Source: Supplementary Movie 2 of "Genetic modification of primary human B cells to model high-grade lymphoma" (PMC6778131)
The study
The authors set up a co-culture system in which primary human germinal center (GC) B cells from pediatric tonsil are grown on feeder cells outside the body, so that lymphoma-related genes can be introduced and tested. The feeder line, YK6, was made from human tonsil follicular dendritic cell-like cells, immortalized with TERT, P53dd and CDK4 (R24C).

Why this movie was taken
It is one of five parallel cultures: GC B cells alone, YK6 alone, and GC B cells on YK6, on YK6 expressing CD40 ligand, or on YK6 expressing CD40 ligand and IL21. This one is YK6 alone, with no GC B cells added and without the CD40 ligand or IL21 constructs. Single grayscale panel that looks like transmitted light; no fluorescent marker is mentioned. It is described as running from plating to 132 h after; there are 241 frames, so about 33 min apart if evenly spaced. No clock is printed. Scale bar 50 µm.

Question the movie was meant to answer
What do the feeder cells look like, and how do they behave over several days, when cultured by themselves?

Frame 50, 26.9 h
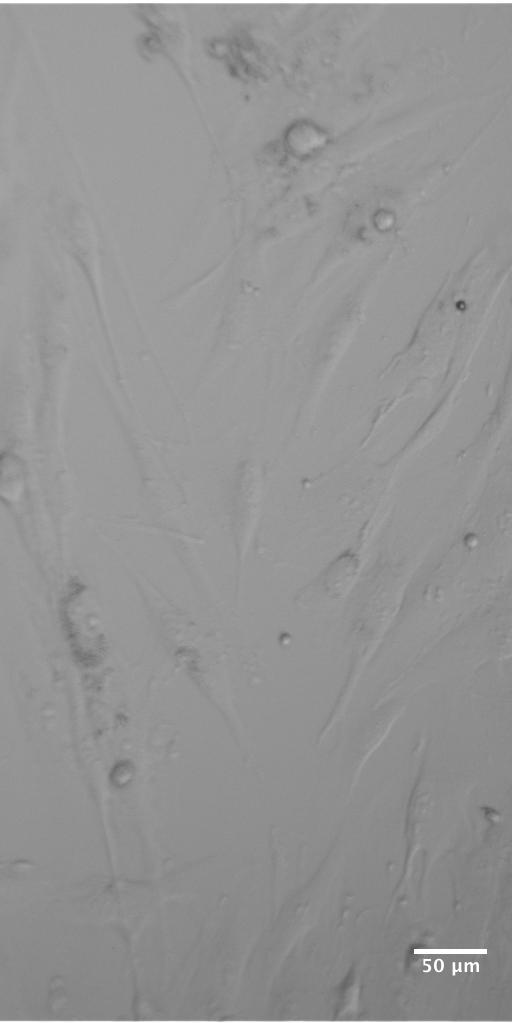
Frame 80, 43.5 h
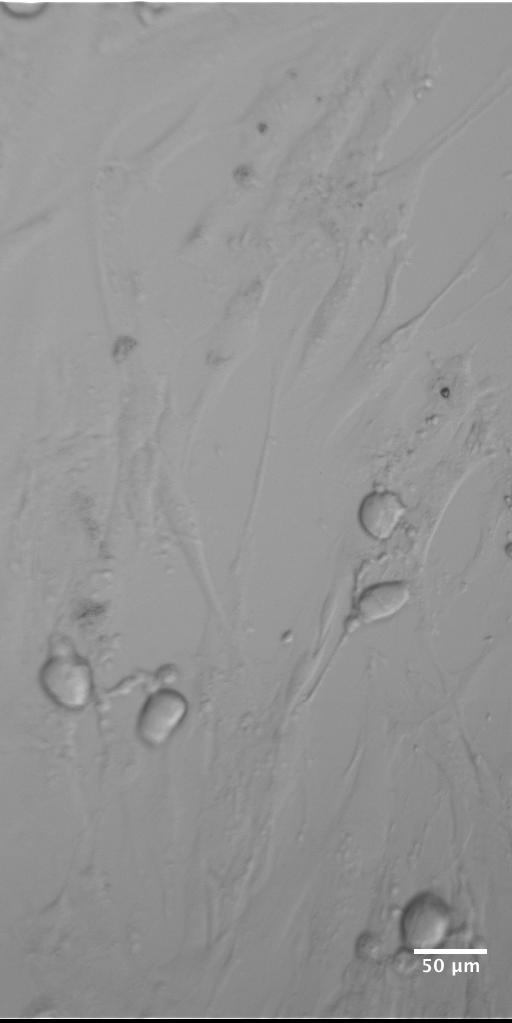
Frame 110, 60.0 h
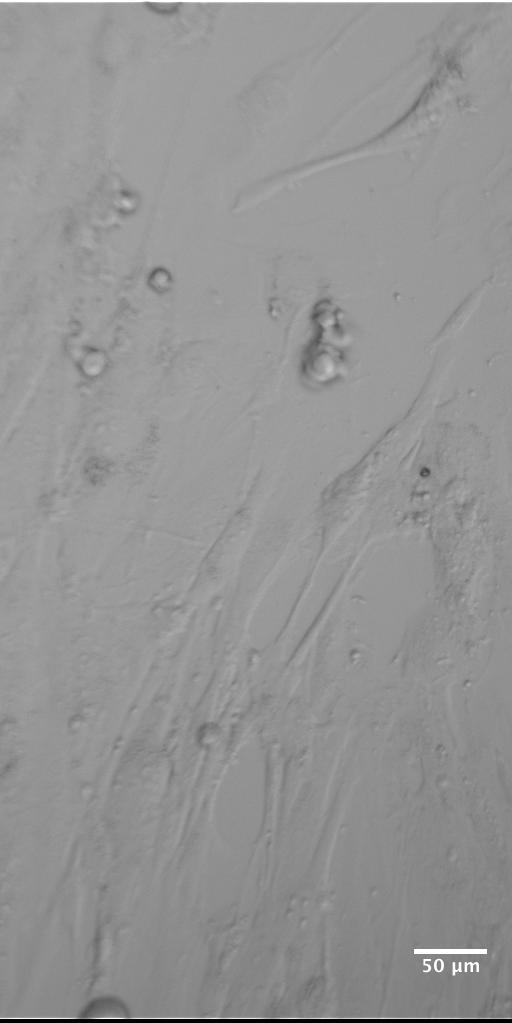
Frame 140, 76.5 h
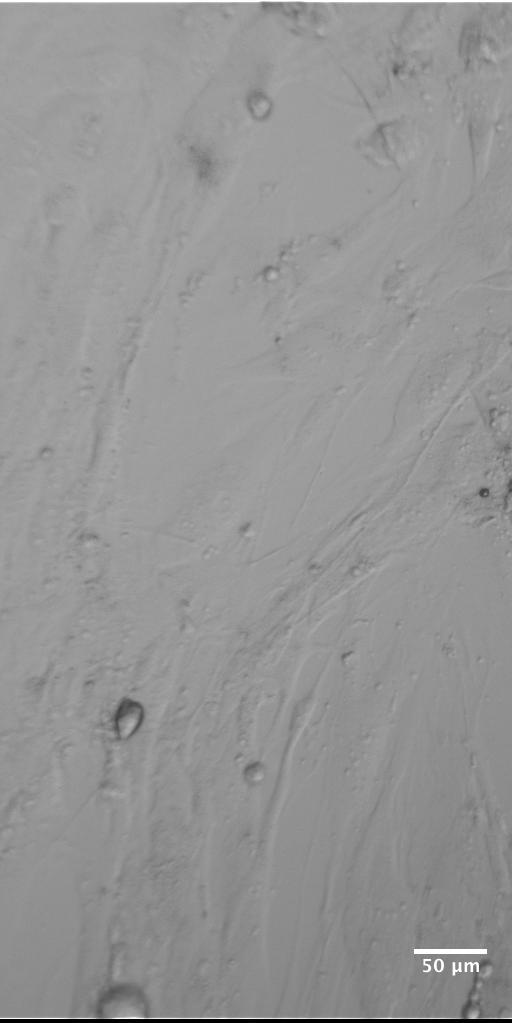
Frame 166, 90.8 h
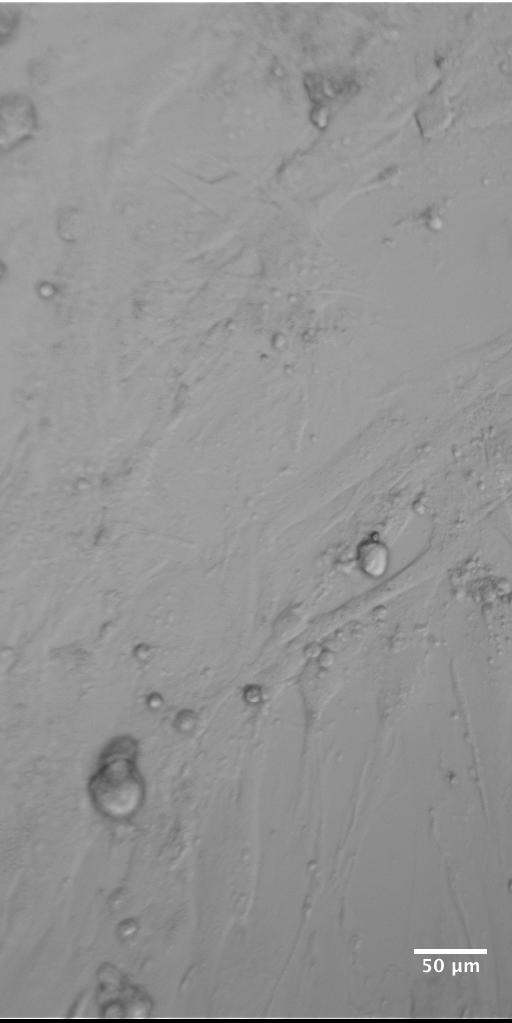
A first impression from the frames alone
Mitotic-like round feeders differ about twofold in diameter, possibly reflecting mixed ploidy. Seen: bundle spindles round to roughly 22-30 µm (20.9, 61.1 and 90.8 h), whereas flat feeders outside it round to roughly 34-50 µm (17.1, 28.6, 57.2, 64.4, 80.3 and 113.9 h). If they are near-spherical, a twofold diameter range is about an eightfold volume range. Known: cell volume tends to scale with DNA content, and loss of p53 function lets tetraploid cells keep cycling. Inference: the line may contain a small spindle class and a large, flat, partly polyploid class. Not every rounding is a proven mitosis, and the 50 µm body was not a clean sphere.

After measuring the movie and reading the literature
Rounded feeder cells vary in size, one continuum
When these immortalised tonsil support cells round up, their diameters spread smoothly from about 22 to 42 micrometres; elongated cells in the bundle tend to be somewhat smaller than flat ones, but not half the size, and whether this reflects extra chromosomes was not tested.

What cannot be tested comes first: this movie has no DNA or nuclear signal, so it cannot show ploidy, and at 33 min per frame not every rounding can be proved to be a mitosis.

The size variation the first reader saw is real, and its direction holds. The twofold, two-class split does not. I outlined 27 smooth round bodies using the 73 px scale bar. They run from 22.0 to 42.3 µm, so 0 of 27 bodies are separated by a full twofold. Log diameter fits one bell curve better than two. Several quoted flat examples are not clean spheres at the quoted time: one is retracting, one lopsided and one a polygon; the smallest bundle example is irregular and debris-laden.

Bundle bodies are nonetheless smaller. All 8 of 8 are at or below 29.2 µm, while 14 of 19 outside exceed it (p=0.005). My first brief-only comparison gave p=0.19, but two small outside bodies had tracks of 4 and 9 frames. Removing them leaves 27.0 µm (n=6) against about 31.1 (n=8), p about 0.04 by hand. That is 1.15 times in diameter, about 1.5 times in volume, from one field with unblinded labels. About 5 of these 14 brief roundings show two lobes or masses afterwards.

Some bodies stay round far longer than a normal mitosis, one for about 26 h and one for about 8 h. I first thought these created the contrast. Automatic tracks do not support that: long bodies are only slightly larger in the main movie and Movie 3, and smaller in Movies 4 and 5.

A broad size range recurs in 3 of 3 other feeder movies, with one component favoured in 2 of 3; Movie 4 (n=13) favours two. The spindle/flat link was not tested there.

Mixed ploidy remains possible. Doubling volume raises diameter by only 1.26, which my test would detect in 12.5% of runs, against all runs at 1.59 or 2. The line carries a p53-blocking fragment; published work links p53 loss to tetraploidy and finds mixed-ploidy sarcoma lines, but tetraploid fibroblasts can also grow with functional p53. Ordinary growth variation fits equally well. The source passages, Fig. 1 and Supplementary Fig. 1 report no feeder sizes or ploidy. DNA-content flow cytometry of YK6 would decide.

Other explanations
(a) Mixed ploidy inside the continuum: about 30%, may coexist with the best explanation. For: P53DD and CDK4 R24C make tolerance of doubled genomes plausible; the brief bundle/outside volume ratio of about 1.5 and the wide spread are compatible; f106-112 rounds for about 5 frames, blebs and appears to spread as one mass, possible failed division, 1 ambiguous case. Against: no DNA or nuclear measure; no two peaks in the main movie.

(b) Two distinct classes about twofold in diameter (eightfold in volume): about 5%. Against: 0 of 27 bodies separated by twofold, one component preferred, good power. For: Movie 4 prefers two components, n=13.

(c) Growth-size, cell-cycle or hypertrophic variation in an uncloned line, without ploidy change: about 50% as a contributor; not separable from (a) here.

(d) Bodies that stay round for hours (handling, stress or delayed mitosis) inflate the large end: about 30% as a contributor. For: f162-210 and several others are large. Against: automatic tracks show little size difference in the main movie and Movie 3, and the opposite in Movies 4 and 5. Detections, which count the same body repeatedly, peak at f81-100 in the main movie, Movies 4 and 5 and f61-80 in Movie 3, after the jumps in the main movie; a handling cause was not tested.

(e) Focus or outline error: under 10% for the whole range, but it inflates the largest values quoted.

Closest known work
Nearest opened: PMC5369993 (opened in part): sarcoma lines are mixtures of diploid, tetraploid and aneuploid cells, with a noted size difference and similar mitosis duration. Same: mixed-size mesenchymal line, rounding used to time mitosis. Differs: DNA content measured there.
PMC3208627 (opened in part): live imaging of tetraploid cells with different p53 status; states that p53 loss facilitates spontaneous tetraploidy. Differs: tetraploidy known, other cells.
PMC3730083 (opened in part): proliferating tetraploid normal human fibroblasts with functional p53, so p53 loss is not required.
PMC2276016 (opened in part): tonsil FDC-like stromal lines, very large and fibroblast-like, described as morphologically uniform; no mitotic size or ploidy found.
PMC10257419 (abstract only).
Left as new: only the rounding-size distribution for YK6 and a modest bundle/outside shift in one field.

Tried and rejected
Duration as the main explanation: supported by my hand labels (p=0.005) but not by automatic tracks, which reverse in Movies 4 and 5; withdrawn. The p=0.19 brief-only comparison: depended on two mislabelled bodies; corrected to p about 0.04 by hand. Multipolar or failed division of large cells: f33 three-lobed but two masses at f34; f110-112 ambiguous; no proof. First detector run and first cross-movie run printed nothing and were redone. Not done: blinded relabelling, spindle/flat labelling in Movies 3-5.

